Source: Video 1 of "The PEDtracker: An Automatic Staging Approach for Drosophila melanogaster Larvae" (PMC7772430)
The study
The authors build a camera set-up and Fiji and R scripts to follow single Drosophila larvae from egg to pupa over about 10 days, measuring position, size and activity, in order to time developmental events such as hatching, molting and pupation.

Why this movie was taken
It is an example recording covering the period of the molt from larval stage one to larval stage two. One wild-type Canton-S animal is kept alone in a round silicone chamber on agarose-sucrose-yeast food, covered with clear film and glass, in a climate chamber (about 25 °C, 65% humidity). There is no stain or fluorescent marker: these are greyscale camera images with constant LED light from below. The view is cropped to one chamber, 1 cm across (about 300 pixels). Images were taken every 20 s (3 per minute) and are played at 3 per second; at that rate the 488 frames span roughly 2.7 h. No clock or scale bar is printed.

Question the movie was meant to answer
How do the larva's position, posture and movement behave over the period around this molt?

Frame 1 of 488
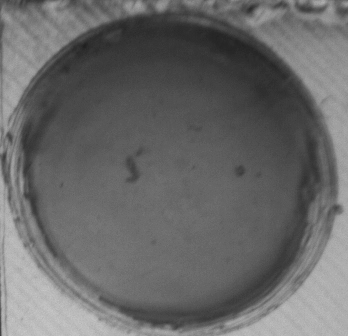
The system is a single first-instar Drosophila larva living on and in its food, near the end of the instar. Its cuticle cannot expand indefinitely, so growth is punctuated by molts. In work on other larvae, a pulse of the steroid ecdysone makes the epidermis detach from the old cuticle (apolysis) and secrete a new one. Falling ecdysone then permits the peptide hormone ETH to trigger the shedding sequence, in which body-wall contractions free the animal from the old cuticle, tracheal linings and mouth hooks. Larvae typically feed and crawl by head-to-tail muscle coordination, but become quieter around shedding because the feeding apparatus is being replaced. This recording asks whether that pause, and any change in posture or position, can be read from one animal's outline every 20 s.

At this moment the likeliest larva is the bent, elongated body left of the chamber centre: it is roughly 1 mm long against the 1 cm chamber, fitting a late first instar, and its curvature suggests a flexed body wall. A compact dark spot toward the opposite side could be debris, a food pit or a foreshortened animal. One frame cannot settle identity, activity or molt stage; movement will have to do so.

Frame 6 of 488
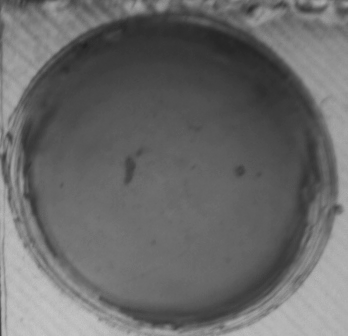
The bent body is confirmed as the larva: over about 100 s it reshapes itself while staying at the same spot. Its free end is first hooked to one side, swings outward so that the outline is longest and straightest about 80 s in, and is drawn back within the last 20 s.

A larva has no rigid skeleton, so this probably reflects body-wall muscles working against pressurised body fluid: contraction on one side bends the trunk, its release straightens it, and shortening of longitudinal muscles on both sides pulls it in. Neuromuscular control is therefore active, without net crawling. The part of the outline nearest the small fixed speck stays dark and in place throughout; the larva may be lying over another feature in the food there, so it is unclear whether that end is anchored or whether the trunk really becomes stouter. Feeding in place, head casting or pre-molt movement could each look like this, and head and tail cannot be told apart. Single postures 20 s apart also miss individual peristaltic waves, which in crawling larvae last about a second.

The compact spot across the chamber does not move, making debris or a food pit likelier than a second candidate animal. No shedding is visible.

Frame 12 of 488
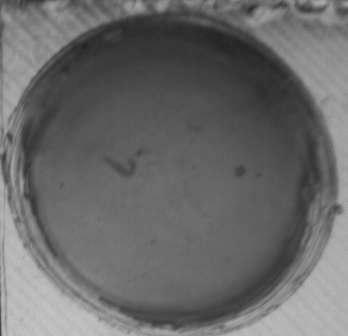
The larva is still active and working one small patch of food: over these two minutes it repeatedly bends and shifts around the same spot without leaving it. It pulls clear within 20 s as an arch, reverses its curvature, curls along the other side of the patch, then returns and extends its trunk toward the nearer chamber wall. These reversals imply that body-wall muscles on opposite flanks contract in turn, as in larvae that turn and reorient.

The larva's departure exposes a second small, stationary mark, perhaps a food pit or debris, which it had been lying over. The current hook may be partly this mark too.

Local feeding would explain such confinement, but mouth-hook strokes cannot be resolved, and pre-molt restlessness remains possible. The animal shows no sustained quiescence and no recognisable shedding.

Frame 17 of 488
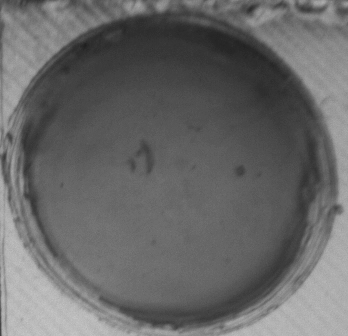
The larva is still mobile and keeps returning to the same food patch, alternating quick relocation with brief spells of little displacement. Within 20 s it leaves the patch and arches beside it. By the next sample it is back alongside the two fixed marks, its trunk straight and about 1 mm long. It barely changes over another 20 s, then bends around the marks' far side and shifts only slightly into the current frame.

Its departure shows that the earlier hook did include the second mark, so that tight curl was overstated. The bends themselves are real, and probably reflect unequal longitudinal-muscle contraction on the two flanks.

The near-still pairs are too short to count as pre-molt quiescence: the larva could be feeding in place with its mouth hooks, which would not register here. Repeated returns fit local foraging, perhaps guided by food taste or texture, though restlessness before shedding is not excluded. No cast cuticle is recognisable; both marks predate these movements.

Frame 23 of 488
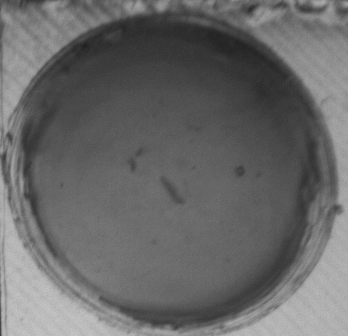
The larva has switched from working around one spot to slow directed travel, so its motor output now produces net displacement. It first curls one end back toward the two marks, then within 20 s swings that end away and straightens. It then advances about 0.3 mm per sample for roughly a minute, the trailing end following the leader. In the last 20 s the rear hardly moves while the leading end swings from one side to the other.

An end that sweeps, chooses a heading and leads is probably the head, which tentatively answers my earlier uncertainty, although larvae can also crawl backward. The sweeps resemble the head casts larvae use to sample odour and taste before turning. Peristaltic waves presumably drive the advance, but at about one body length per minute this is far slower than free crawling in other recordings, so it may be feeding as it goes.

The marks stay behind unchanged. Sustained movement argues against quiescence now, and no shedding is visible.

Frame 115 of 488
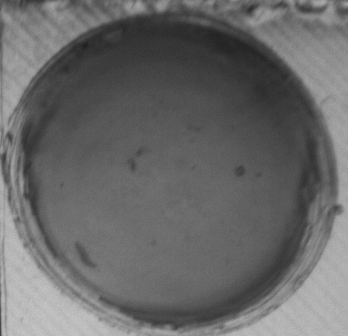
The larva has left its central foraging site for the chamber edge, alternating fast runs with long local work, so about half an hour on it still shows no lasting pre-molt immobility. After about a minute of turning it bolts at about 9 min, covering over 5 mm in a minute to reach the wall. It then folds and turns at the wall for some four minutes and crosses about 5 mm to the opposite wall. It works there for roughly 15 minutes within a patch about 1.5 mm wide, one end often hidden in the dark rim while the exposed end keeps changing angle, so it is active rather than quiescent. For several minutes it is almost lost from view. Finally it follows the curve of the wall, covering about 2 to 2.5 mm in each of the last two minutes.

The runs imply repeated body-wall peristalsis with little stopping to feed; the wall site could be food probing or digging, though mouth-hook strokes are unresolved. Wall-following is common in larvae of this species, where touch can hold an animal along an edge. Search for food, or restlessness before shedding, could also drive the trips.

The food edge on its later route darkens at about 34 min while the larva is nearly 4 mm away, so the animal did not trigger that change. No cast cuticle is recognisable.

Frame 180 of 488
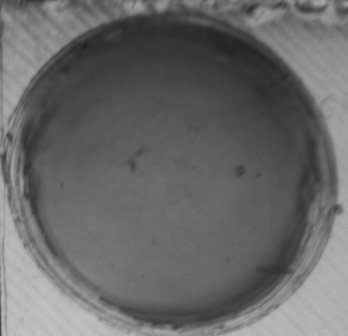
About an hour in, the larva is still fully mobile, having switched from long local turning to sustained crawling. After leaving the wall it spends about 13 minutes on one patch of open food, drifting within roughly 3 by 2 mm at under 1 mm per minute while its trunk alternates between straight and arched. Over the last seven minutes it first changes heading and flexes into a tight C. It then travels toward the side it had been patrolling, shuttles back and forth there, and in the final minute heads for the opposite wall, following a path of over 5 mm. That is about twice its recent wall-following pace and similar to its first run to the wall.

Tight flexion probably comes from longitudinal muscles shortening on one flank, and the run from successive bilateral peristaltic waves. The local stay away from any edge shows that wall contact alone does not hold it, and fits feeding in place, although mouth-hook strokes are unresolved. The speeding up could be food search or restlessness before shedding. Straight bodies measure about 1.2 to 1.3 mm throughout, and no cast cuticle or lasting quiescence is evident, so neither growth nor molt stage can be read here.

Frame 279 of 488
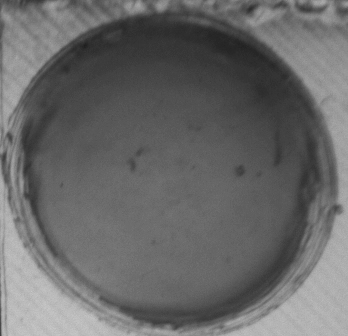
The larva has switched from fast roaming to prolonged inactivity, the strongest candidate so far for the quiet phase around the molt. It first crosses the chamber back and forth at about 7 mm per minute, then stops beside the wall at about 62 min. After a few minutes of shuffling and a near-still spell there, it stays for about 17 minutes (68–85 min) within half a millimetre, mostly straight with one end against the wall. This is not total immobility: every few minutes the free end hooks or the trunk shifts slightly. At about 85 min it rouses, bends and relocates over roughly three minutes, then straightens beside the fixed spot and has held the same place and heading for nearly four minutes.

Locomotor circuits have therefore almost stopped producing net crawling. In L1-to-L2 larvae elsewhere, double mouth-hook plates appear about 25 minutes before ecdysis, which proceeds through pre-ecdysis contractions to mouth-hook 'biting' and a backward thrust [PMC12393706]. A stop of this length fits that timetable, and the small bends could be ordinary adjustments or early pre-ecdysis movement; plates, tracheae and contraction waves are all unresolved. Rest or feeding in place is less likely to explain so long a halt but is not excluded. No cast cuticle is visible, so shedding is not shown.

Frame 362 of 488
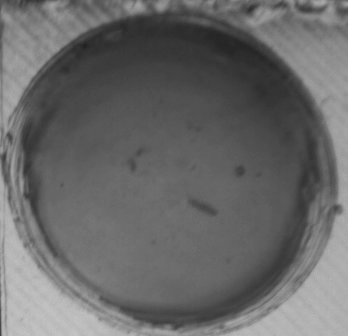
The larva ends its long halt, turns vigorously near the same place, then roams the chamber; shedding most plausibly falls in this transition. It stays motionless until about 100 min, making that halt 11 minutes, with no detectable movement between samples. Meanwhile its outline shortens from about 1.27 to 1.16 mm, perhaps through contraction or the front withdrawing. For the next six to seven minutes it jerks, hooks and reverses within about 1.5 mm. As it leaves, a faint new mark a few tenths of a millimetre across remains where its trailing end had been, and it persists. That is what a cast cuticle would leave, but feces or disturbed food could look similar. In other L1-to-L2 larvae, ecdysis ends with biting movements and a backward thrust that free the animal [PMC12393706]; these are unresolved here.

From about 107 min strong peristalsis drives wall-following and repeated crossings, averaging over 4 mm per minute and reaching about 9 mm in one minute, broken by a two-minute stop at the wall. This may be food search with new mouth hooks, after feeding was interrupted. In the final minute it pauses straight over open food. Straight length is still about 1.2 mm, so the molt brings no sudden growth that could date it.

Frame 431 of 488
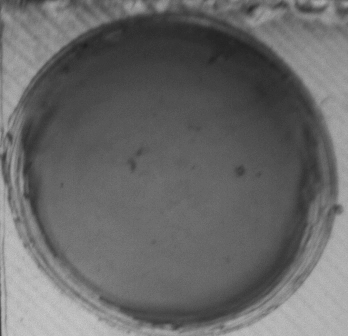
The larva goes on roaming: the brief stop is over at once, and for about 15 minutes it runs back and forth across the chamber and along its walls at roughly 5 mm per minute on average, with no pause longer than about a minute. Such sustained high locomotor drive, with little stopping to feed, continues the state it entered after its long halt and fits search by a newly molted animal, though exploration alone would look alike.

Then it slows. For two to three minutes it presses along the wall nearest the fixed spot, and the dark material at that edge changes shape while the larva is on it and stays changed, so it probably pushed or burrowed into food there. It bends inward and leaves, covering nearly 3 mm in a minute, slows to about 1 mm per minute, reaches the wall further round and stays about two minutes, changing the angle of its exposed end. Wall stops with a working end could be renewed feeding, but mouth-hook strokes are unresolved.

The faint mark left where it ended its halt is still in place, as a cast cuticle would be. The roughly 1.2 mm length does not exclude a molt, since larvae generally grow gradually after shedding; new mouth hooks or spiracles would be diagnostic but are unresolved.

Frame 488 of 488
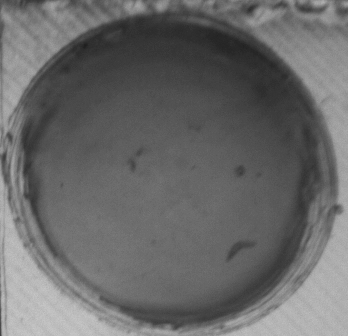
The larva slows from roaming to local activity and ends the recording settled over open food. It first runs along the wall at over 4 mm per minute. It then stays about five minutes at the far wall, part of that nearly still, and works slowly along it before moving inward. For two to three minutes it goes between hook, straight body and arch within about one body length, so its flank muscles are still reorienting it. For the last five minutes it keeps to one place; over the final 3.7 minutes the bend opens slightly and then barely changes.

This stop differs from the long halt around the presumed molt: it is shorter so far, and small changes of posture continue through most of it, whereas in the last 11 minutes of that halt no movement could be detected. One end rests on a small mark that was already there, so resumed feeding or rest after the molt is likelier than a second quiescence; mouth-hook strokes remain invisible. The held bend could reflect sustained tone on one flank or simply a passive posture.

The stop's outcome is cut off. Straight length is still about 1.2 mm, and the faint mark left after the long halt persists, so the molt is inferred from the halt, that residue and the burst of roaming, not seen as shedding.

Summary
A molting larva must replace its cuticle and mouth hooks between bouts of feeding and crawling. In other work, ecdysone starts new cuticle formation, and its fall lets ETH organise shedding. None of these signals is visible here; the movie shows only their possible motor output. For about 9 min the larva mostly bends and turns around one central site, presumably by alternating flank-muscle contraction. It then runs to the wall and alternates runs with long local stays until about 57 min, including some 15 min at one wall site. It crosses the chamber back and forth at up to about 7 mm per minute until 62 min and stops beside the wall. From about 68 to 100 min it is nearly immobile: 17 min with occasional small bends, a 3 min relocation, then 11 min without detectable movement while its outline shortens slightly. It turns vigorously in place until about 106 min and leaves a faint, persistent mark behind. It then roams for about half an hour at 4 to 5 mm per minute, reaching about 9 mm in one minute, and finally slows to wall stays and a 5 min stop. Straight length remains about 1.2 to 1.3 mm.

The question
Largely answered for movement, only indirectly for the molt. The order is local work and runs (frames 1–187), a long halt (about 206–300, interrupted at 257–267), turning in place (300–320), roaming (321–407), and slowing with local stops (to frame 488). Before and after the halt, bends and hooks accompany turning and the trunk is mostly straight in runs; during the halt it is mostly straight and still. A straight body thus occurs in both states, so posture alone does not indicate state. Shedding is not resolved, but the halt, the struggle-like turning and the new mark place it most plausibly at about 95–106 min. The companion movie of the next molt shows the same order in one larger larva: fast runs, a halt of over 50 min with brief shifts, shortening late in the halt, a new residue at the site, and renewed roaming. These are one animal per molt, so the pattern is suggestive.

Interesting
1. A new mark a few tenths of a millimetre across appears where the larva turned after its halt and stays to the end. It may be the cast cuticle with its mouth hooks; feces or disturbed food could look similar. The matching residue in the companion movie raises confidence to moderate. Higher magnification of the mark, mouth hooks and spiracles would settle it.

2. Fast runs both precede and follow the halt. The first could be a search for a molting site, the second food search with new mouth hooks after a fast. The order is well supported, the causes are not. Tracking many animals, with and without food, would test them.

3. The food edge along one wall darkens abruptly at about 34 min while the larva is nearly 4 mm away, so a settling film or condensation is likelier than digging. A second edge changes at about 137 min with the larva on it, where burrowing is plausible. Empty chambers and side-view imaging would separate these.

